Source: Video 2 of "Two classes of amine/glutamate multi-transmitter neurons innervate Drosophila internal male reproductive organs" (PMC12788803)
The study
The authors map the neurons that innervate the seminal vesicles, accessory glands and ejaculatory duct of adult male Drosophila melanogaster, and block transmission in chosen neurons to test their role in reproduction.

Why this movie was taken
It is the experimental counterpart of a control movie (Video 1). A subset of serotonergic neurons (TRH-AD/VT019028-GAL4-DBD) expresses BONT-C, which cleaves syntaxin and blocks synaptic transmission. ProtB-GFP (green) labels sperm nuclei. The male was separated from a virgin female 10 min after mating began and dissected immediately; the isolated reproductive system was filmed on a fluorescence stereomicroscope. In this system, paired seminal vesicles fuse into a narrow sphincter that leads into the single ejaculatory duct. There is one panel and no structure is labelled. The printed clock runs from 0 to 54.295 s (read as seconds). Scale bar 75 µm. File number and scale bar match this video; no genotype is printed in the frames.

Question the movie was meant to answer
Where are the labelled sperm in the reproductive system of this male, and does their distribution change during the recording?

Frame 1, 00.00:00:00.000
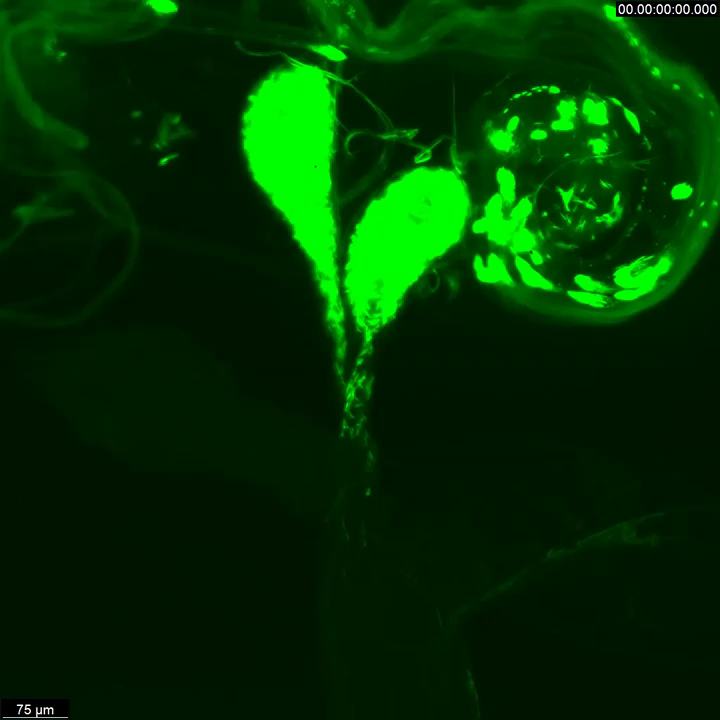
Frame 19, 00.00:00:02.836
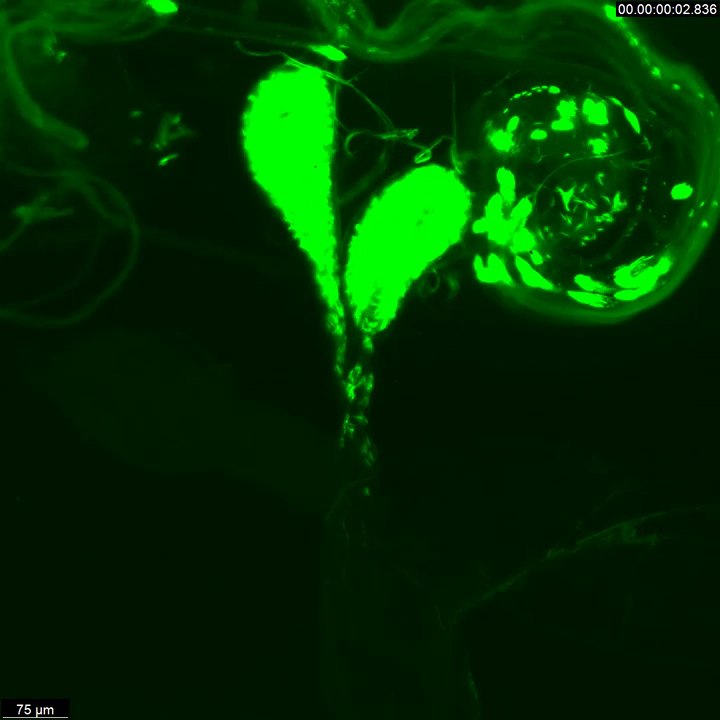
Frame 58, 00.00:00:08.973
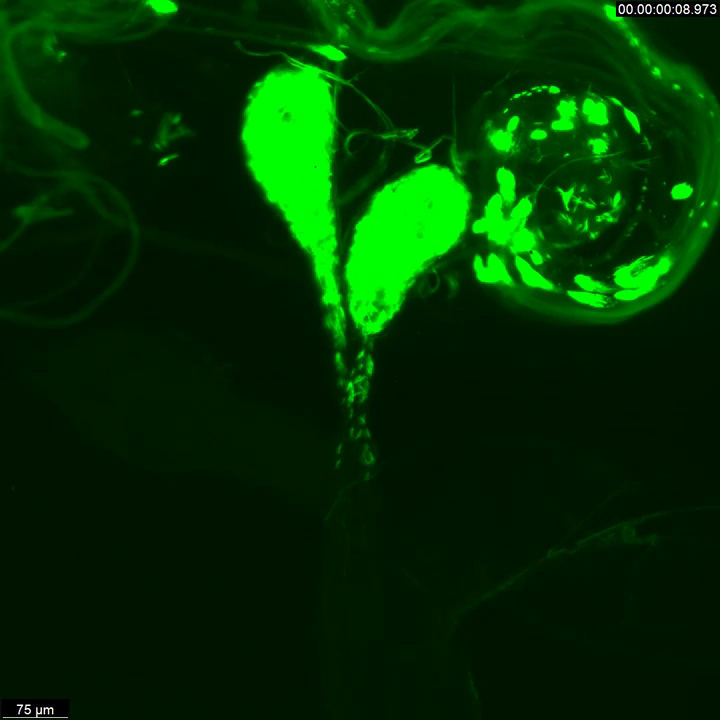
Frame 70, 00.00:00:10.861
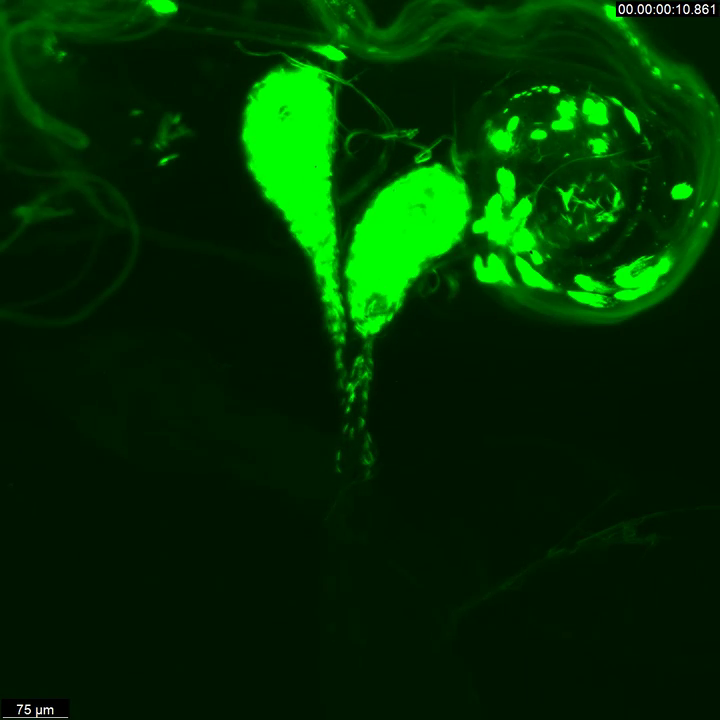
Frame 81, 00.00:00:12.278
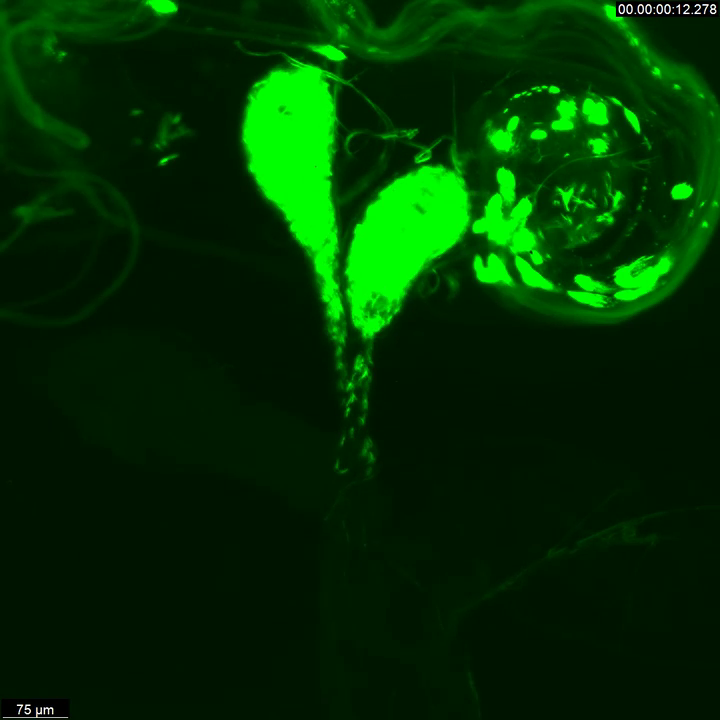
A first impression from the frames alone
Sperm stay vigorously motile in the outlets, yet the trail makes no net advance into the duct. Seen: nuclei in the outlets regroup, reverse and turn throughout, neighbours move in opposite directions, and the trail ends about where it began, with both vesicles still full and no clear nuclei farther down the duct. Inference: motility and emission are separable. Swimming does not replace the drive that normally empties the vesicle, and BONT-C in the chosen serotonergic neurons leaves motility intact. This is stronger than a simple 'no sperm in the duct' result, because it argues against dead or rigidly jammed sperm as the cause. Limits: one male, an isolated organ, and saturated vesicles.

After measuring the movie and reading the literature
Blocked males' sperm move but turn back
In the one filmed male fly with a set of serotonin neurons silenced, many sperm heads at the exit of the sperm stores kept moving without measurable net progress toward the outgoing duct, but a normal male's sperm, already in the duct, also made no forward progress once the organ was cut out.

The deciding comparison could not be made: no control outlet is resolved well enough to track, and there is one silenced male. A second test went against the first reader's inference: sperm in the control duct also made no forward progress. What follows describes this male, not a proven effect of its neurons.

After ten minutes of mating, its sperm remained in the vesicles and their outlets. Only one frame in three is new, so motion is sampled every 0.47 s. Across 92 outlet track segments the median speed was 1.4 µm/s, against 0.04 for fixed spots; the fastest tenth exceeded 5, but the fastest tenth of fixed-spot steps, mostly linking error, reached 1.2. Some nuclei stayed put. Of neighbouring moving pairs, 28 of 73 were opposed; the majority moved together, so some shared motion is present.

Net velocity toward the duct was 0.20 µm/s, with an interval from -0.18 to 0.60. That excludes fast delivery, not slow creep. Gate crossings were roughly balanced, while brightness shifted unevenly along the outlet.

The kymograph adds detail. All five resolved events at the trail's front ended in retreat: three descents turned at nearly one depth, one deeper nucleus was seen only withdrawing, and one ran down at about 21 µm/s, vanished for two images, and was probably the nucleus that climbed back. One more was still descending when filming stopped. Matched by eye to the published figure, the deepest point lies about 25 µm short of the outlined duct. A faint residual lower down is probably fibre brightness.

So the resolved outlet sperm are not all dead or rigidly jammed. 'Motility not abolished' is supported; 'motility intact' is untested. Lack of net flux is not a mark of silencing, since the control shared it. The males differ in where sperm were at dissection, which the paper reports.

Why heads turn is open. A closed outlet fits the authors' view, but two of five events were deeper than the usual turning depth. Tails still packed in the vesicle could draw heads back without any barrier. Wall contraction or fluid stirring may contribute; my stillness measure was not validated on a contracting organ.

The passages read in the paper do not describe sperm motion. Motile sperm that are never transferred are known from willistoni hybrids; normal heads are reported to swim in the duct and largely stop in the vesicle. A relevant 2011 paper could not be opened.

Verdict: a real, unanalysed detail, modest in interest. The next test is to film control and silenced outlets with tails and lumen labelled, before and after serotonin.

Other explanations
(1) Excised-organ effect: no net flux in either isolated tract. FOR: control duct, 1 of 1. AGAINST: the missing duct sperm predate filming. About 0.7 for the zero-flux part.
(2) Closed sphincter as blind end. FOR: 3 of 5 front events turn within y 475-479. AGAINST: 2 of 5 were deeper (493, 502), so no single sharp stop; lumen not visible; control outlet not seen. About 0.3.
(3) Tail tethering: sperm are about 2 mm long, tails perhaps still in the vesicle, drawing heads back. FOR: fast run then return; heads trail in tail-first swimming in females. AGAINST: tails unlabelled. About 0.4, compatible with 2.
(4) Passive motion by wall contraction or fluid swirl. FOR: whole-organ contractions move vesicle sperm elsewhere; 45 of 73 neighbour pairs move the same way; vesicle bright area varies about 5%. AGAINST: landmarks nearly still, hairpins, individual fast runs. My rigid registration was not validated on a movie with known contractions, so weak peristalsis is not excluded. Contribution likely enough (0.3); sole cause about 0.1.
(5) Imaging artefact. Static spots do not move like this; about 0.02 as sole cause.
(6) Motility partly impaired by silencing. Untested; cannot be excluded.

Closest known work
Nearest opened: PMC4415281 (passages): sterile D. willistoni hybrid males have plentiful motile sperm but transfer none. Same: motility separate from transfer. Different: hybrid cause, no live outlet view. Left as new: a live view, in one silenced D. melanogaster male, of outlet sperm moving and retreating short of the duct.
PMC10786823 (opened): control sperm heads swim swiftly in the duct but generally stop in the vesicle while tails beat; the moving outlet heads here are a partial contrast, in a different and looser region.
PMC3098850 (passages): sperm swim tail-first in females; beat frequency higher after mating.
PMC5765343 (passages): sperm taken from the vesicle are motile.
PMC12788803 (opened): source; reports the block, not the motion.
PMC3080424 (Yang and Lu 2011): unavailable, possibly directly relevant, so novelty is limited by this gap.

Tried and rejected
Drift, focus, brightness and repeated-frame explanations. 'Deepest object' at y=544: a fibre revealed by a brightness step. Small junction-box registration gave spurious 10-30 px jumps. The 'trach' box overlapped the vesicle edge, so it was not used as static; speeds in that run used a superseded scale. Control outlet speed: not measurable. Video 4 waves: whole-frame signals did not resolve them, so contraction was not validated. A 15 s rhythm: only three events, not claimed.

